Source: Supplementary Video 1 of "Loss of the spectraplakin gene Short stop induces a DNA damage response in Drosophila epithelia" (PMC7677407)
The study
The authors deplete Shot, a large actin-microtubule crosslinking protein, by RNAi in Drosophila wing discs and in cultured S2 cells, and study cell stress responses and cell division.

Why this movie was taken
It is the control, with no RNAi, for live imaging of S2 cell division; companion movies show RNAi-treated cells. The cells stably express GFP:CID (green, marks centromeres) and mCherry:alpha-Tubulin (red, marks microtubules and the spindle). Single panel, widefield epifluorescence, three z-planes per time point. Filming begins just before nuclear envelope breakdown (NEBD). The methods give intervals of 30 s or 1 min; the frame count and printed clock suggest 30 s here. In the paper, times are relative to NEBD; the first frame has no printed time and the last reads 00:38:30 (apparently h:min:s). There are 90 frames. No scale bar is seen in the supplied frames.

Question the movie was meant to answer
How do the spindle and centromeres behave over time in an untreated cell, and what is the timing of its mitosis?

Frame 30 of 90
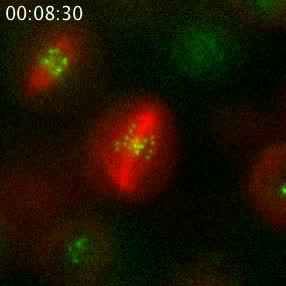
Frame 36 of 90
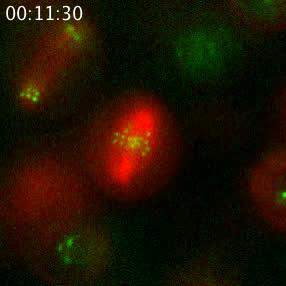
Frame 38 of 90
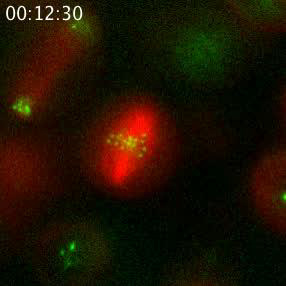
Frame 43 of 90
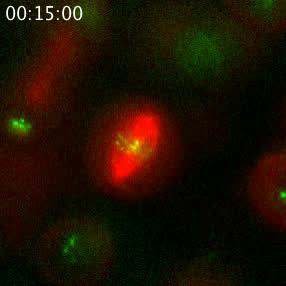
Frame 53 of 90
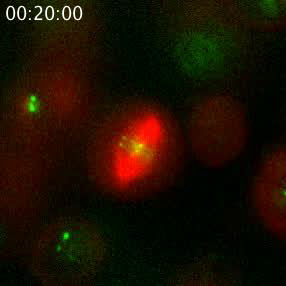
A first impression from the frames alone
Two unsynchronised cells seem to follow nearly the same anaphase curve, so the neighbour's anaphase probably began earlier than noted. Seen, by eye: shifting the neighbour by 45 frames (22.5 min) makes the centromere separations nearly match. The neighbour at frames 34, 36 and 39 has spacings of roughly 1 : 1.9 : 2.7, and the main cell at frames 79, 81 and 84 has roughly 1 : 1.8 : 2.6. Absolute spacings are also close, and both level off at about three times the starting value. The match holds although the neighbour's tubulin signal is much dimmer. On the same shift, the neighbour's open, box-like centromere cluster at frames 30-31 corresponds to main-cell frames 75-76, when its rows are already parting. The neighbour's sisters may therefore have split about 1-2 min before the 9.5-10 min given in the notes. Inference: once triggered, segregation may run a fixed programme that does not depend on how long metaphase lasted or how strongly tubulin is labelled. That would make the separation curve a sensitive readout for the Shot-depleted cells.

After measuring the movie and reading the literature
Two neighbouring fly cells separate chromosomes alike
Two untreated fly cells that divided about 22 minutes apart pulled their chromosomes apart along almost the same projected distance-time curve, but a third, gene-depleted cell took nearly twice as long, so this one pair cannot show that the timing is fixed.

When sister chromosomes part, two motions add up: chromosomes approach the poles and the spindle lengthens. The control movie contains two such events, the filmed cell and a dimmer neighbour that divided earlier. The first reader proposed that they follow the same course, that the neighbour started earlier than noted, and that segregation may be a fixed programme.

Three things cannot be tested here: true 3D separation (no z-planes), dependence on metaphase length (the neighbour already has a spindle-like pattern in frame 1), and any population claim (one pair).

The first part holds for 2 of 2 control anaphases. Shifted by 44.7 frames (22.4 min), the projected curves overlie with an error of about 2 pixels over a rise of more than 100 pixels; the neighbour is 5-9% faster. The rise from 20 to 100 pixels took 2.97 and 3.10 min, though the neighbour's tubulin is about two-fold or more dimmer. Its levelling-off is not established, because its upper group is faint and near the edge by frames 41-43.

The earlier onset holds in a milder form: frame 30 just leaves, and frame 31 clearly leaves, the metaphase spacing, about 0.5-1.5 min before the noted time.

Several measurements weaken the match. A fit ending at frame 36 prefers a 1.2-fold amplitude. The neighbour's projected spindle is 8-9% shorter, so it is either smaller or more tilted; if tilted, correction makes the pair less alike. One number, the time scale, describes most of the curve, so a close overlay is less surprising than it looks.

The fixed programme is not supported. The only other anaphase, after depletion of Shot and GADD45, has a similar shape but runs about 1.8 times slower, by two trackers. That shows that the method can see a difference and that the pace is not universal; one cell cannot show that Shot sets the pace. The Shot-only movie never reaches anaphase.

The paper times only envelope breakdown to anaphase onset (Fig. 6D) and scores errors in fixed cells (Fig. 7). S2 anaphase kinetics, with a large spread between cells, are known (PMC3080273), as are onset-aligned curves under other treatments (PMC6706241).

Verdict: a real, measured match in one pair of cells, otherwise ordinary. What remains is a testable question: is the pace reproducible in controls, and slowed when Shot and GADD45 are lost?

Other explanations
1. Projection makes the pair look more alike than it is (true speeds differ by more than 15%: about 25%; can coexist with the best explanation). For: shorter projected spindle in the neighbour; its upper group defocuses from about frame 35. Against: a smaller spindle, not tilt, explains the length equally well.
2. A fixed programme independent of metaphase length and tubulin label (about 10% in strict form). For: 1 pair matches. Against: Movie 3 is 1.8 times slower; the needed metaphase length is unknown; control NEBD-to-anaphase times in Fig. 6D span roughly 18-86 min by eye, but no anaphase speed is attached to them.
3. Tracking or display artefact (under 3%). For: blurred, edge-near upper group after frame 40. Against: groups are plain by eye; fit stable to threshold; same tracker separates Movie 3 from the pair.
4. Chance: two draws from a spread of about 48% of the mean agreeing within 10% is not rare, roughly 1 in 10 (estimate, and the published rate is a different measure). One time-scale number describes most of the curve, since Movie 3 also fits after rescaling, so matching many points adds little.

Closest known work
Nearest, PMC3080273 (opened): S2 anaphase A and B run together in 60% of cells; chromatid-to-pole 0.0098 +/- 0.0047 um/s (n=10), anaphase B 0.017 um/s; warns S2 mitosis is more variable than in other lines. Same: anaphase motion over time in S2 cells. Differs: no centromere-to-centromere curve and no time-shifted pair.
PMC6706241 (opened, passages): onset-aligned pole-to-pole distance and half-spindle velocity in groups of S2 cells; taxol or KLP10A loss slows separation. Same: the separation pace used as a readout. Differs: not Shot; no link to metaphase length in the passages read.
PMC5077699 (opened, passages): mitotic duration insulated from earlier cell-cycle variability. Related idea, different stage.
Not opened: PMC5372008, PMC5192431 (reviews).
Left as new: only the measured overlay of this one pair and the slower Movie 3 cell. Eight of ten searches used.

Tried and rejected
First tracker failed on the neighbour after frame 36-37 (clock mask cut the upper group, which was also faint); replaced by local centroids with a text-only mask. Amplitude fit of 1.2 on windows ending at frame 36 trades off against shift, but is reported as counter-evidence to equal amplitude. Metaphase-length independence: not testable. 3D tilt: only spindle length as a proxy, ambiguous. Micrometre speeds not given: the Fig. 6 scale bar has no stated length in the legend shown. Movie 2's largest spread (16.2 px, frame 20) is scattered centromeres just after NEBD, not anaphase. Movie 3's lower group blurs at frames 100-104, so local speeds there are approximate.

